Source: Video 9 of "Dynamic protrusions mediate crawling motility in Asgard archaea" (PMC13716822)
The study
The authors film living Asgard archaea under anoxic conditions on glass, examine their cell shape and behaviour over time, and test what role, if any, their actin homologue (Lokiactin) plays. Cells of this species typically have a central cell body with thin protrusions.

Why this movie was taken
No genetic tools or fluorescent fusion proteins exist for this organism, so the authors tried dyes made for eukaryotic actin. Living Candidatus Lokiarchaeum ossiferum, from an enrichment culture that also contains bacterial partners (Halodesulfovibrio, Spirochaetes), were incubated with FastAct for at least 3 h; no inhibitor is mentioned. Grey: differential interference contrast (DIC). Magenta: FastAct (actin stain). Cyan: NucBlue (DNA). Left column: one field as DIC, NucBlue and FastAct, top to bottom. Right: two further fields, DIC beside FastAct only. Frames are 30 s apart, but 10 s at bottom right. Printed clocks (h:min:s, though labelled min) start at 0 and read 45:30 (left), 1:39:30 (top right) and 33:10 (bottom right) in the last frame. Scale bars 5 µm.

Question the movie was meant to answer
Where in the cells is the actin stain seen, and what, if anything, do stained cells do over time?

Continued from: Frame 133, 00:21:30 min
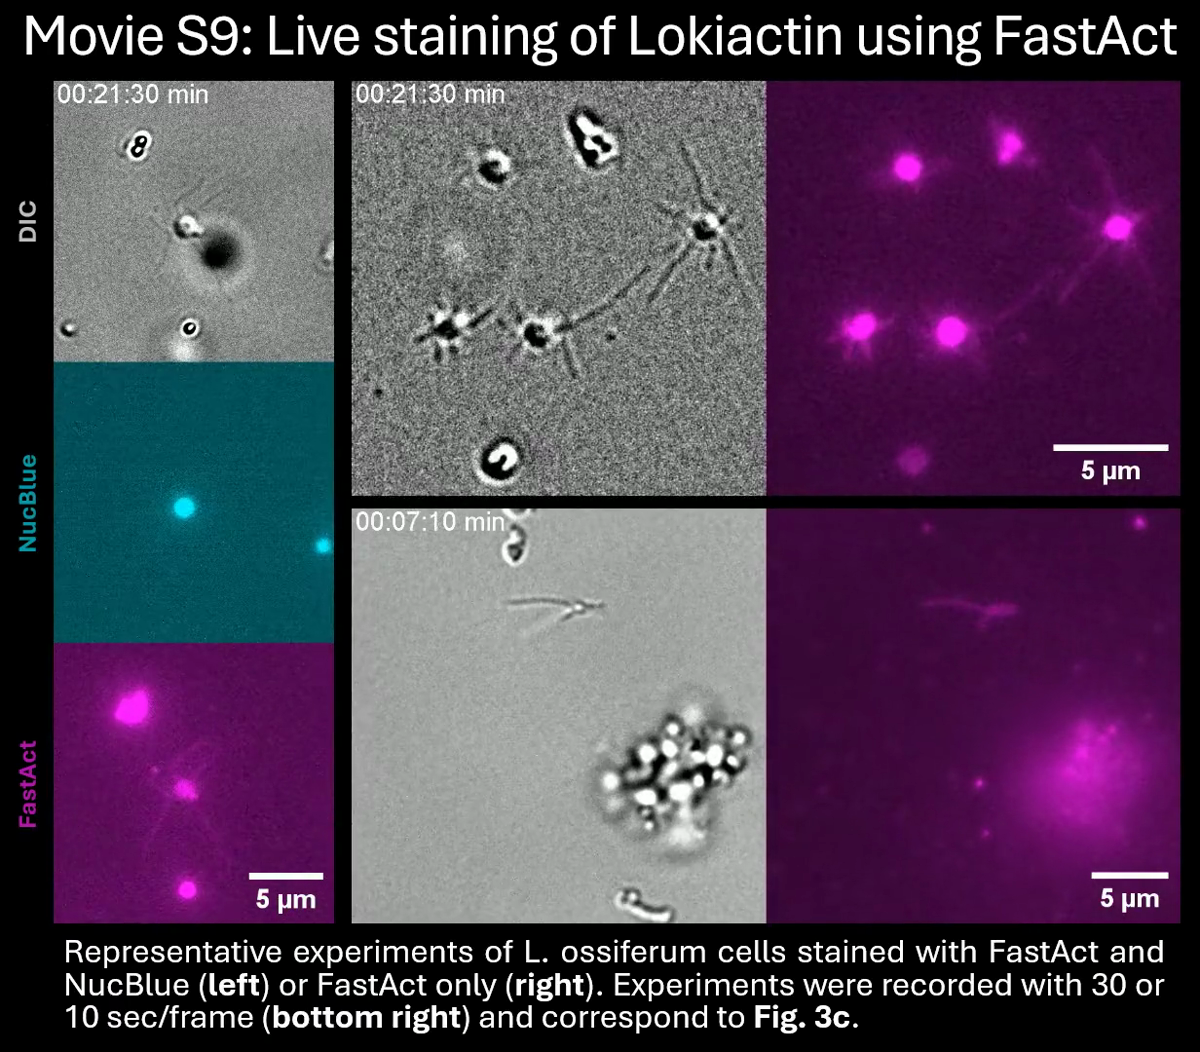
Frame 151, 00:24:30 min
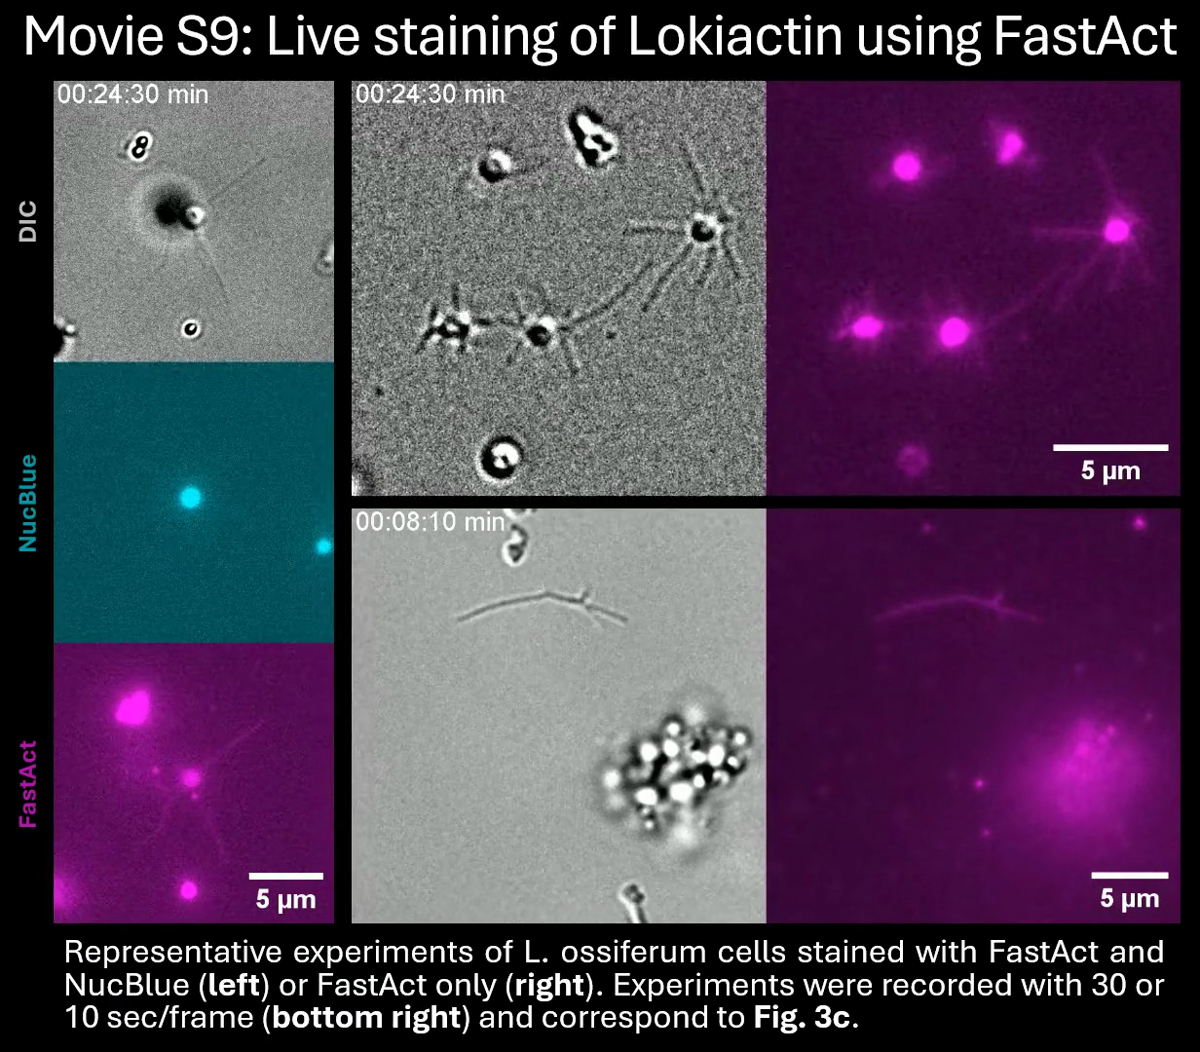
The nearly bodiless cell now opens to nearly twice its earlier span. Its longest arm reaches from about 4.5 to nearly 9 µm past a slight kink, mostly after 7:30 on its own clock, with weak FastAct along it. However, a long branch shows at 7:50 and is gone by 8:10, so arms unfolding or tilting into the focal plane remain likelier than about 4 µm of Lokiactin-driven growth in under a minute.

In the left field, the body and its NucBlue-stained DNA move together about 0.8 µm, mostly between 23:00 and 23:30, while compact bodies stay put. A straight FastAct-positive arm of 5-6 µm then extends in roughly that direction. Arm tension could pull the body, but loose bodies passing close by could nudge it.

In the top-right field, the cell farthest right holds position yet shows a roughly 3 µm FastAct-positive arm toward the pair's side. The strand between the pair becomes distinct again, consistent with repeated, transient arm contact.

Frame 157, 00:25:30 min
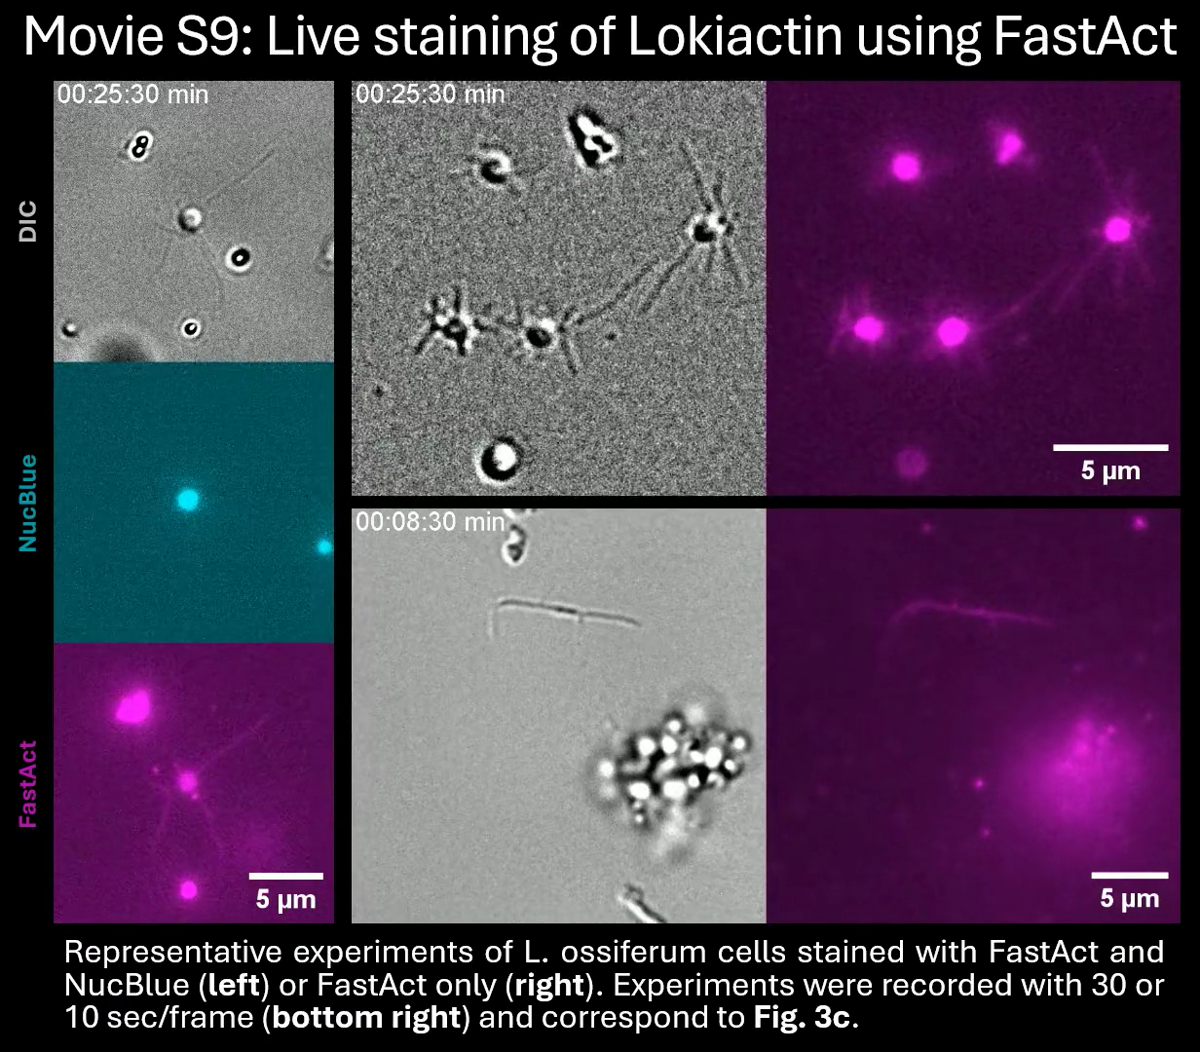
The cells lose and bend individual arms within 10-30 s while their bodies stay anchored. In the top-right field, the cell farthest right loses a roughly 3 µm arm on the pair's side between 24:30 and 25:00, in both DIC and FastAct, while its body and its long arm aimed at the pair stay beside the neighbour's. Loss of a single arm argues against whole-cell rotation; retraction with Lokiactin disassembly is possible, but so is swinging out of focus. The pair's left cell again spreads into a star of short stained arms.

The nearly bodiless cell folds one end into a sharp hook of about 2 µm within 10 s, as the rest straightens to about 9 µm. FastAct follows the bend, so the stained arm is locally flexible rather than a rigid rod. Passive buckling is enough to explain it.

In the left field, the body and its NucBlue-stained DNA slip about 0.3 µm away from the long arm, which persists, and a lower arm bows. Loose bodies keep drifting past, so flow could cause this.

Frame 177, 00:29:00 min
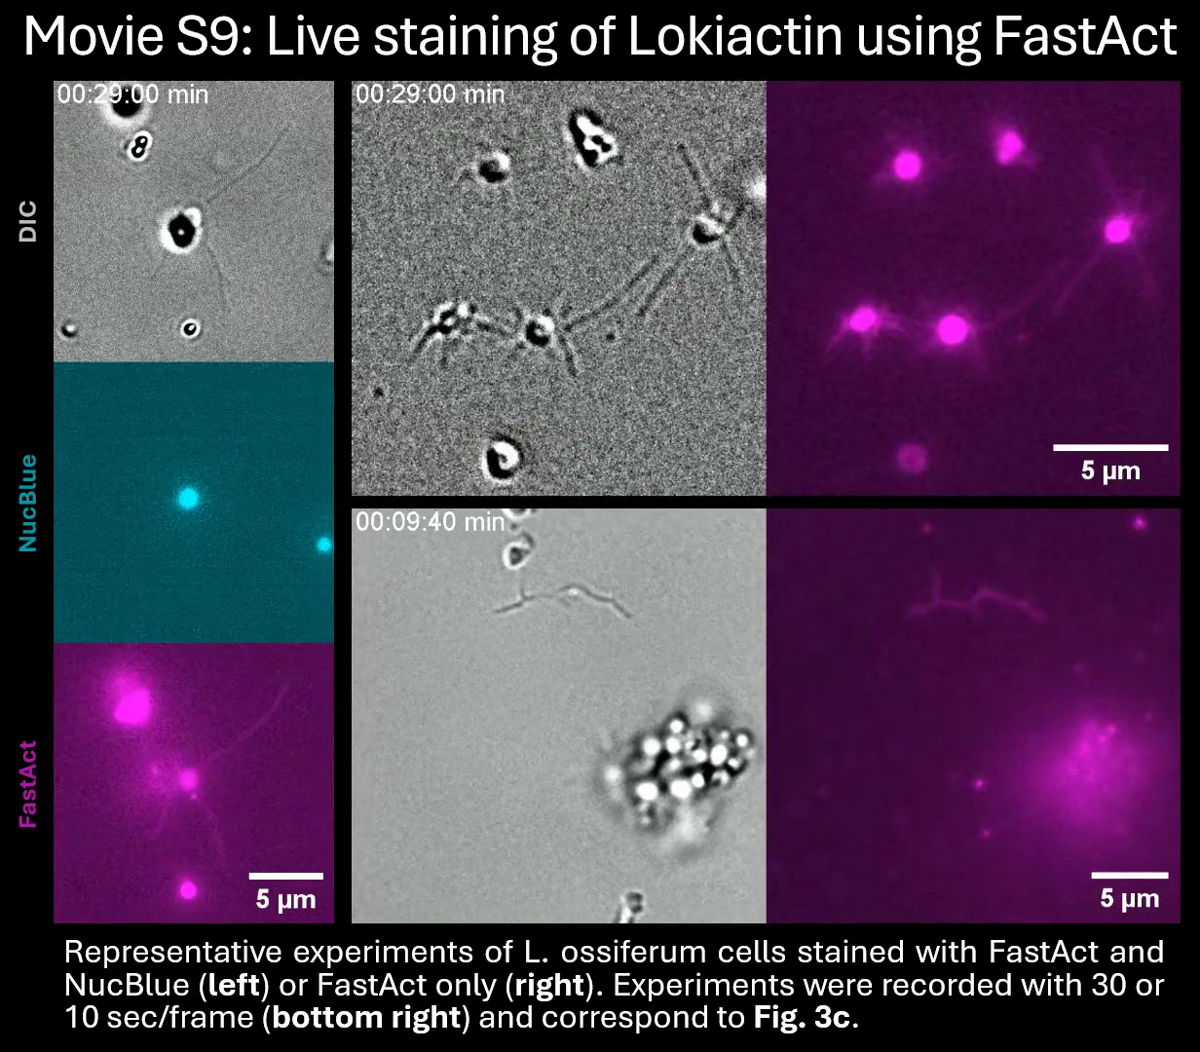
The anchored archaea still keep their bodies in place while the arms remain mobile, and one arm lengthens slowly. In the left field, the long FastAct-positive arm gains roughly 1.5 µm of visible length by 27:30 as it swings steeper, then holds that length. This slow change fits Lokiactin-supported growth better than the earlier jumps did, but flattening into focus could also produce it. The body and NucBlue-stained DNA slip about 0.6 µm away from the arm by 28:00 and are back by 28:30, within 30 s. A loose refractile body is then still about 6 µm away and reaches the cell only at 29:00, so it did not push the cell back; elastic recoil or arm tension is likelier. The overlap at 29:00 only makes the cell look swollen in DIC, since its DNA spot does not enlarge.

The nearly bodiless cell loses its hook within 10 s, stays straight until 9:00 on its own clock, then forks at one end and buckles into a stained zigzag. Such rapid reversal supports passive bending.

In the top-right field, the pair's left cell moves about 0.4 µm, mostly between 27:00 and 28:30, and gathers arms on its outer side. The neighbour's long arm and an arm from the cell farthest right lie side by side, still separated in DIC.

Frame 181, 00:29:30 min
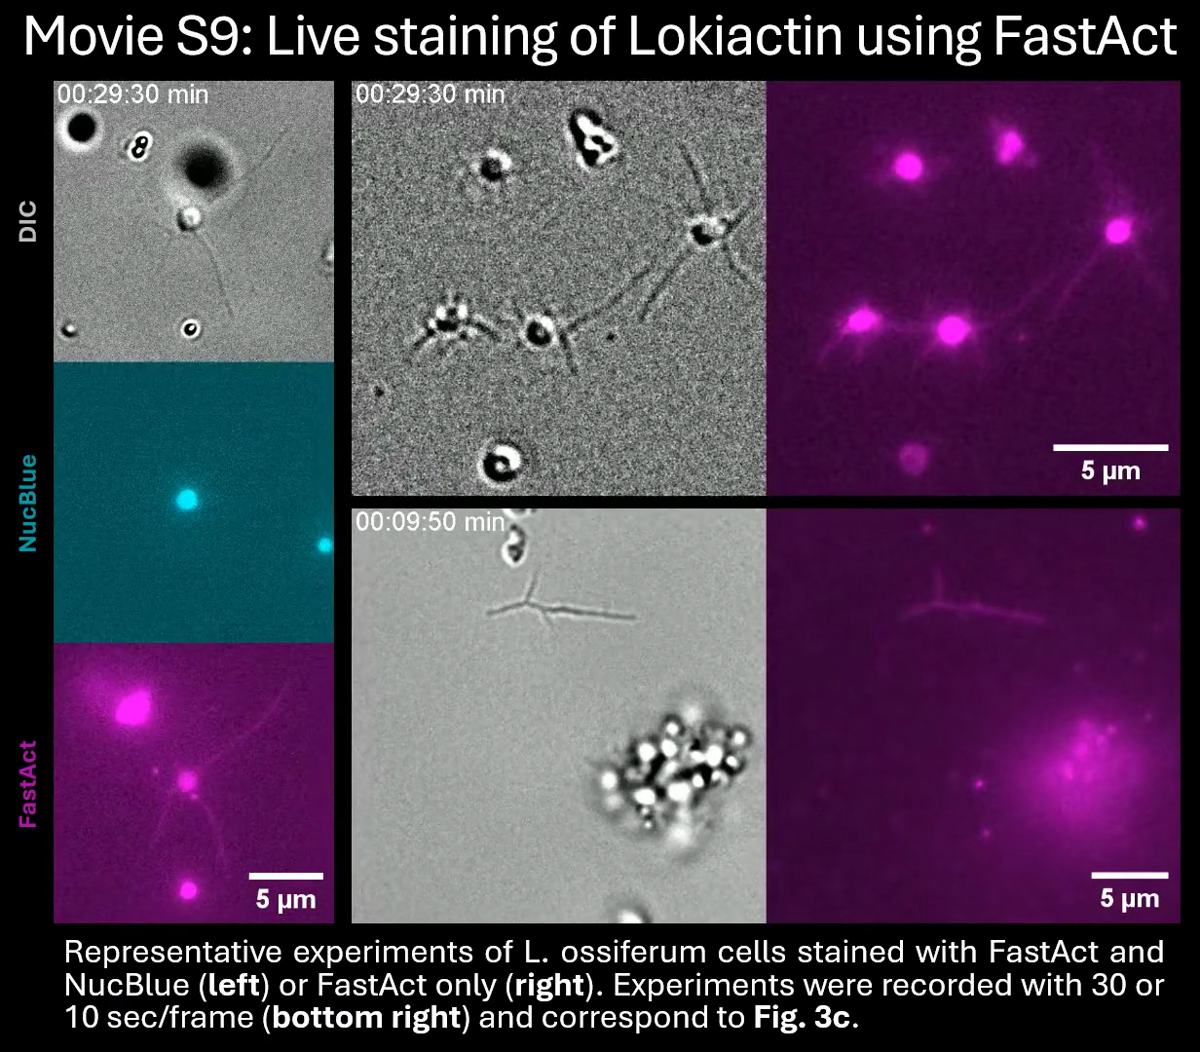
The anchored cell in the left field keeps its place as a passing body clears it. The refractile body overlying it at 29:00 is gone and a defocused one lies just beyond, yet the cell and its NucBlue-stained DNA shift by only about 0.1 µm. The cell had already returned before that body arrived, and now stays after it has left, so its position is set by its own attachments rather than by the visitor. The DIC swelling has vanished, confirming it was overlap, and the long FastAct-positive arm persists.

The nearly bodiless cell undoes its zigzag in 10 s, becoming a nearly straight line of almost 10 µm with a side branch of about 2 µm. FastAct traces both. An arm that buckles and recovers this fast behaves like a flexible, springy filament; that requires no new Lokiactin assembly.

In the top-right field, the cell farthest right swings its lower arm outward while its body holds. Its FastAct signal appears to join the neighbour's arm, but DIC still shows two separate arms.

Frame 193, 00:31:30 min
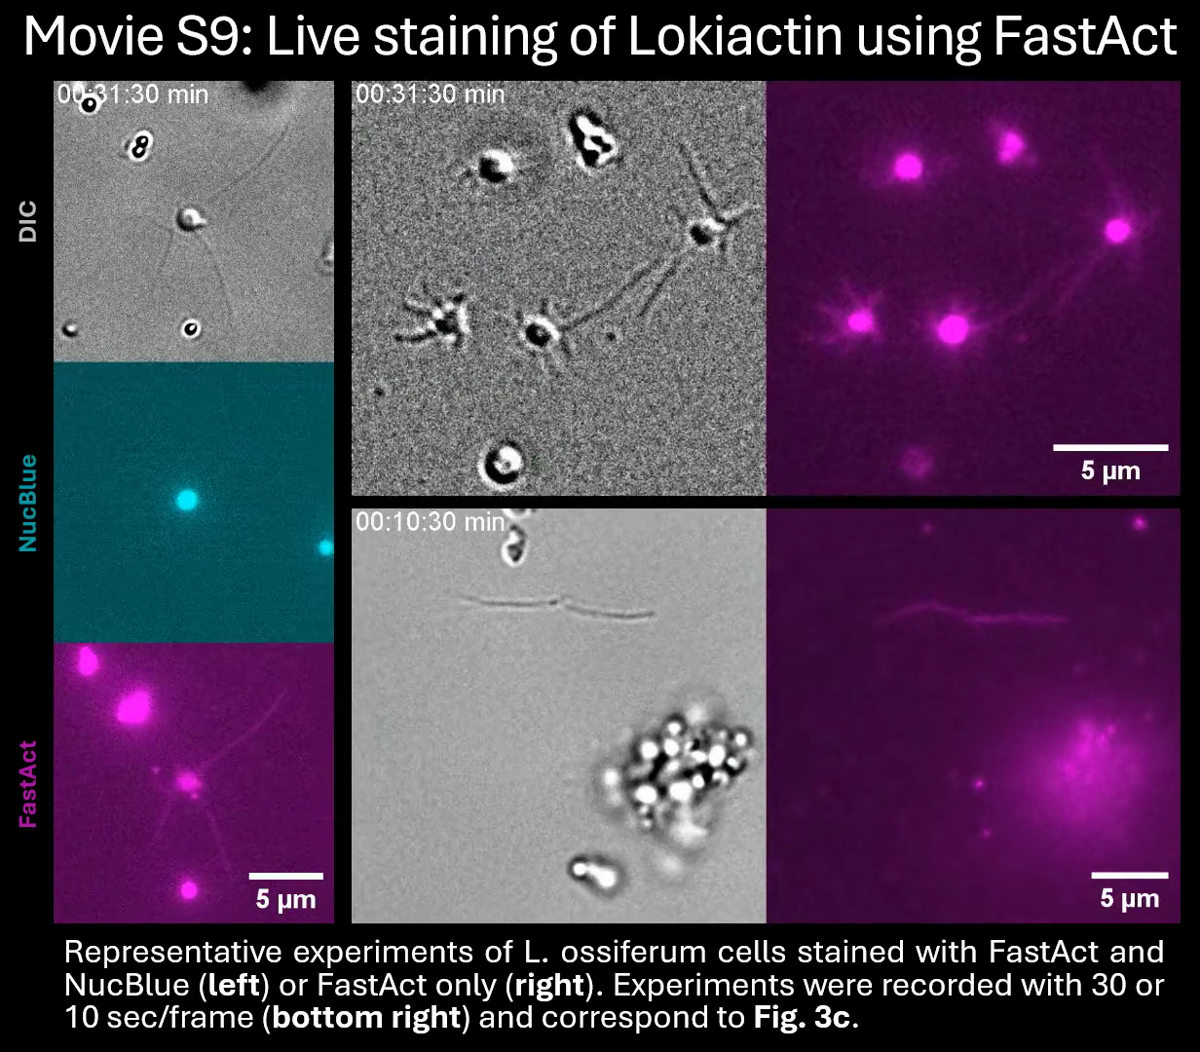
The nearly bodiless cell stretches into its longest shape so far, probably by realigning existing arms rather than building new ones. Its side branch stays upright at 10:00 on its own clock, leans at 10:10 and is no longer distinct at 10:20. By 10:30 the cell forms an almost straight line of 12-13 µm, up from about 10 µm, and most of the gain is on the formerly short side. The branch may have swung into line with that side, with more arm settling into focus. FastAct traces most of this length but shows a stronger bend than DIC, consistent with a flexible arm moving between exposures.

In the top-right field, the pair's left cell gathers its arms on its outer side, and the stained strand to its neighbour fades, again arguing against a lasting bridge. The neighbour's long arm now appears to run almost to the farthest-right cell's body, but an aligned arm from that cell could look the same. That cell's lower outward arm is no longer visible.

In the left field, the body and its NucBlue-stained DNA hold position with all three stained arms extended.

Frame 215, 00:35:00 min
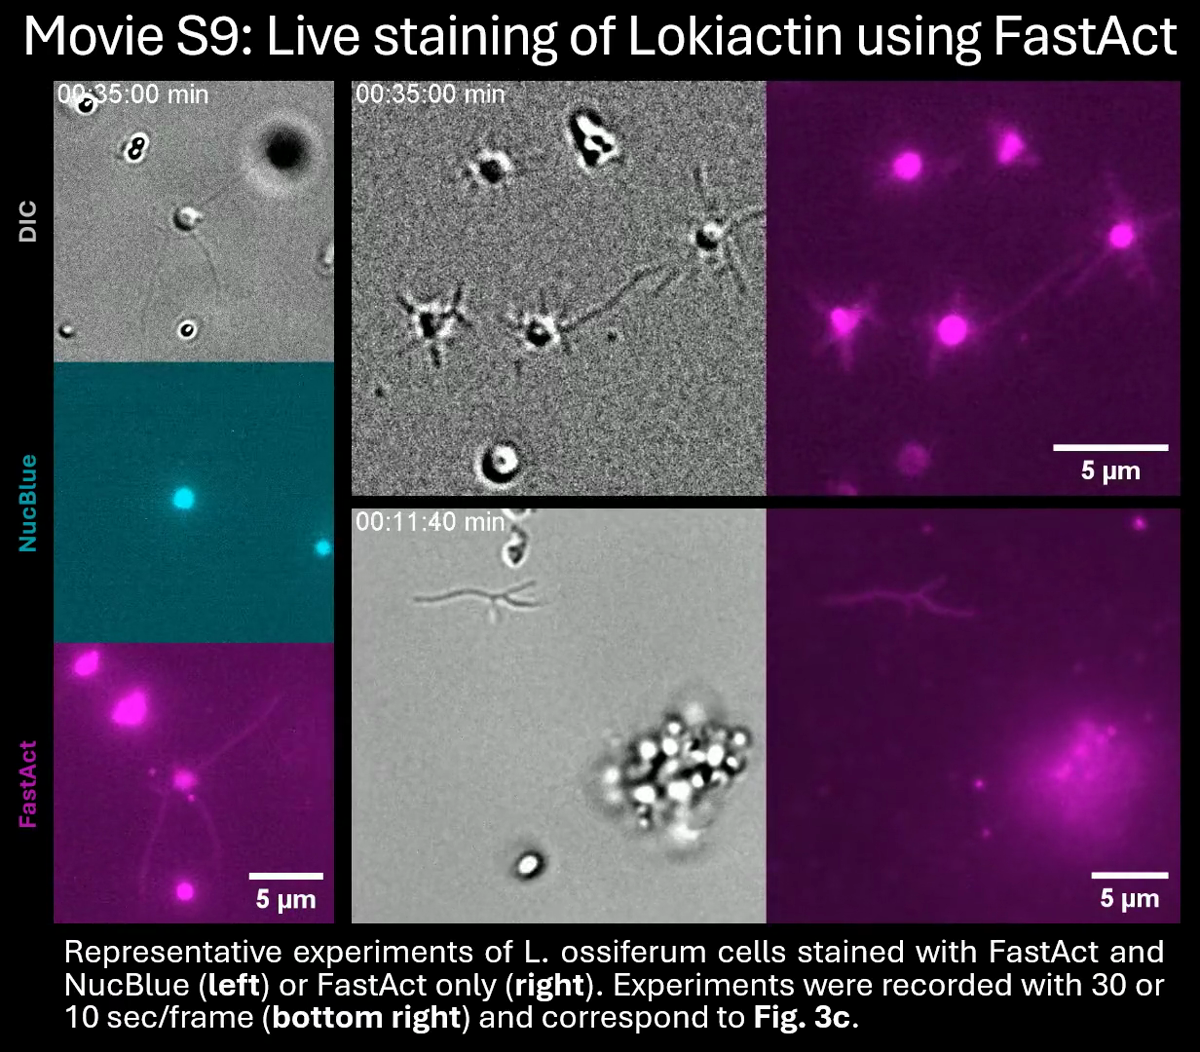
The nearly bodiless cell confirms that its longest line was a passing alignment of existing arms. It stays nearly straight at 10:40 on its own clock, and at 11:00 looks about 3 µm shorter in sharp DIC, yet FastAct still spans about 13 µm because one end has only tilted out of focus. It branches again at 11:10, and by 11:40 is about 8.5 µm long in DIC, with a fork and a short stub; FastAct follows the main arm and fork. Folding or tumbling explains this without large-scale Lokiactin turnover.

In the top-right field, the pair's left cell moves about 0.7 µm away from its neighbour, mostly by 33:00, swapping outer arms for downward ones of about 2 µm that then shorten. The shift exceeds local drift, so changing arm attachments probably repositioned the body, actively or passively. One of the parallel arms of the cell farthest right fades in DIC between 34:30 and 35:00, but FastAct still traces it, so it has left focus rather than retracted; the body stays put.

In the left field, the lower arms bow, but the long arm's FastAct length is unchanged, so its earlier lengthening has not continued; the NucBlue-stained DNA remains in the body.

